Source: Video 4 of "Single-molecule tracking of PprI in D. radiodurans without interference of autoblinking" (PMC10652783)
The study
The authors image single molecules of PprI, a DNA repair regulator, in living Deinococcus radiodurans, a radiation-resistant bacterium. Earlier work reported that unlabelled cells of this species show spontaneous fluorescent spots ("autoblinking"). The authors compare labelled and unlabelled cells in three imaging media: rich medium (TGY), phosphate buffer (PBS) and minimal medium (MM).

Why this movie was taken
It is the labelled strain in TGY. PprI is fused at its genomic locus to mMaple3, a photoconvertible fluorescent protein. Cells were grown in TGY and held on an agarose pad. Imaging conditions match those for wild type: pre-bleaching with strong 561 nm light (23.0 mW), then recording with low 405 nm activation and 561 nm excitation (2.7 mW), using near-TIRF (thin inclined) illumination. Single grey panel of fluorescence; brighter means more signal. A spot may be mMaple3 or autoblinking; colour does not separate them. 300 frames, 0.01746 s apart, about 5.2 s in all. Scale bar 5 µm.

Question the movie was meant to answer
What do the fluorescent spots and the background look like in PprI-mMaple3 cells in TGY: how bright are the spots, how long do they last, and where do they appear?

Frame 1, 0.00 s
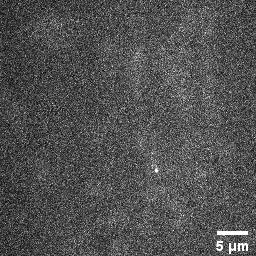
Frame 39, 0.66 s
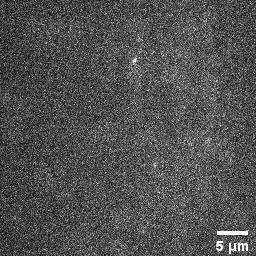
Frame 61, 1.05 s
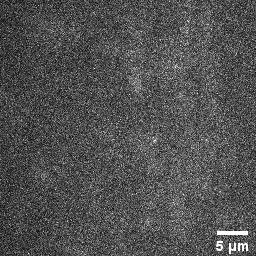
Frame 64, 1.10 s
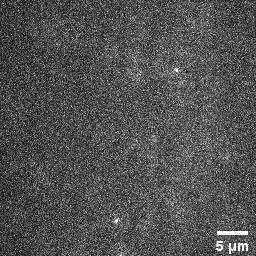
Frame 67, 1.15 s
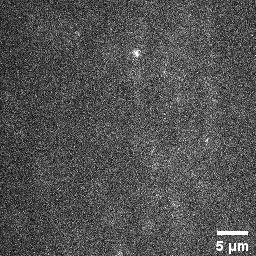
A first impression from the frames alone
A small class of anchored emitters lasts ten exposures or more, absent from the companion control. Seen in frames: six confined emitters last about 0.17–0.65 s (0.00–0.65, 1.12–1.29, 2.22–2.44, 3.02–3.51, 4.26–4.77 and 4.85–5.22 s), while about three quarters of events fill one exposure. The earlier summary counts six events of ten exposures or more against none in unlabelled cells in TGY, although the control has fewer cells. Inference: the long tail, more than brightness, may carry the tagged protein, which would mean that some PprI is held on a slow structure even without described damage. Rare long autoblinking above 1 s is known, so this is not proof.

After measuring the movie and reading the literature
Long-lasting bright spots, some also in unlabelled cells
Six spots in these labelled bacteria do last about 0.2 to 0.7 seconds, but only three of the six stay put, the one unlabelled movie in the same medium also has long-lasting though mostly dimmer spots, and the paper already uses spot duration and an immobile class to describe the tagged protein.

The question is whether a few long-lived spots in PprI-mMaple3 cells in rich medium are the tagged regulator held on some slow structure, and whether unlabelled cells lack them. First, what cannot be tested here: 405 nm dependence, free mMaple3, PprI mutants, nucleoid position and field-to-field variation. Each condition is one 5 s field.

All six listed events exist, lasting 38, 11, 14, 29, 28 and 21 frames. Inverting contrast gives no events; shuffling the frames gives none of ten frames or more.

'Anchored' fits three of six. Frames 1-38, 174-202 and 245-272 have apparent diffusion of 0.06-0.12 um2/s, like injected motionless spots of similar brightness (0.03-0.13). The other three move, one across about 1.3 um. So how long a spot lasts is not how long PprI stays bound.

'Absent from the control' fails at ten frames. Unlabelled TGY has six such linked events, of 10-14 frames, at about four sites, in less cell area. Several are faint, but frames 1-14 and 250-262 are clear point spots, and one dim source persists for about 56 frames.

A stricter contrast partly survives. Events of at least 20 frames number 4, 8 and 19 in tagged cells in TGY, PBS and MM against 0, 0 and 0 in unlabelled cells, and injected bright spots, still or moving, would have been found in unlabelled TGY. But in TGY it depends on the rule: allowing two missed frames gives 6 against 2, and sustained signal is 4 against 1 at a high brightness cut and 5 against 4 at a lower one. The strict 4 against 0 has p=0.125 after area correction. Differences in noise, display scaling and crowding make the comparison across media supportive only.

Best account (inferred, about 65%): most of the four longest bright events here are single tagged PprI molecules, mixed with long autoblinking. What holds the still ones is untested; wall-bound autoblinkers would look alike.

The source paper already makes the core claim. It plots durations in MM (mean 8 frames for PprI, 1.41 for autoblinking), filters by duration, and reports an 18.6% immobile PprI class under normal conditions, read as DNA-bound. It also finds 85 of 165 autoblinking tracks immobile, and calls TGY autoblinking indistinguishable from mMaple3. Floc'h 2018 had seen immobile autoblinkers lasting over a second. What is left is a duration comparison in TGY that needs many more fields. Low interest.

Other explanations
1) All six are long autoblinking (about 20-25%). For: clear 13-14-frame point spots and a ~56-frame dim source in unlabelled TGY; 2 WT events of 20 or more under a looser rule; Floc'h 2018 reports immobile autoblinkers visible for over 1 s. Against: bright ones above level 35 for 20 frames are 4 v 1 in TGY, 21 v 1 over all media. 
2) PprI specifically bound to DNA or a partner, for at least one of f1-38, f174-202, f245-272 (about 30%). For: D* 0.06-0.12, like injected still spots. Against: 3 of 6 long events move; wall-bound autoblinking or nonspecific sticking would look the same; no stain, free-tag or mutant movie. 
3) Detection bias favouring still spots: real only for dim spots (amplitude 60: 4/20 found, 90: 19/20). Against: bright moving spots (D 0.7, amplitude 130) are linked for 20 frames or more in 12/14 here and 14/14 in WT, so bias does not explain the bright events. 
4) Surface dirt or residual pre-bleach fluorophore for f1-38 (about 20%): already on at frame 1, about twice the summed signal of f174-202 and f245-272, then off abruptly. 
5) Noise, drift or codec: excluded for the bright events by inversion and shuffling.

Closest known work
PMC10652783 (opened, source), nearest: same claim, that long duration marks PprI-mMaple3 and some PprI is immobile without damage; it is quantified in MM, not TGY. What is left as new is only a duration comparison in TGY from one field per strain. 
PMC6145920 (opened, Floc'h 2018): in unlabelled D. radiodurans some autoblinkers are immobile and a few stay visible for over 1 s; off-rate about 18 per s set by unbinding; insensitive to 405 nm. This is why duration alone cannot assign identity; no PprI or mMaple3. 
PMC10904395 (opened by passages): single-stranded DNA binds PprI and raises DdrO cleavage, a possible anchor; the passages read are biochemical and genetic. 
PMC5552922 (abstract in search only): binding of IrrE to RDRM DNA or DNA-bound DdrO not observed.

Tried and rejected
Absence from the control at 10 frames: rejected, 6 events in unlabelled TGY. A firm absence at 20 frames: not robust, 6 v 2 with a two-frame gap and 5 v 4 at the lower brightness level. 'Anchored' for all six: rejected, 3 of 6. Three quarters single-exposure: not reproduced, 39%. Noise or linking artefact: rejected. Low control sensitivity: rejected for bright still and moving spots, not for dim ones. My earlier idea that linking favours still bright spots: rejected by moving-spot injections. Linking with gap 4 and threshold 2.5: discarded, shuffled movies give as many long chains. The injection series in a check stopped early; checks supply the missing conditions.

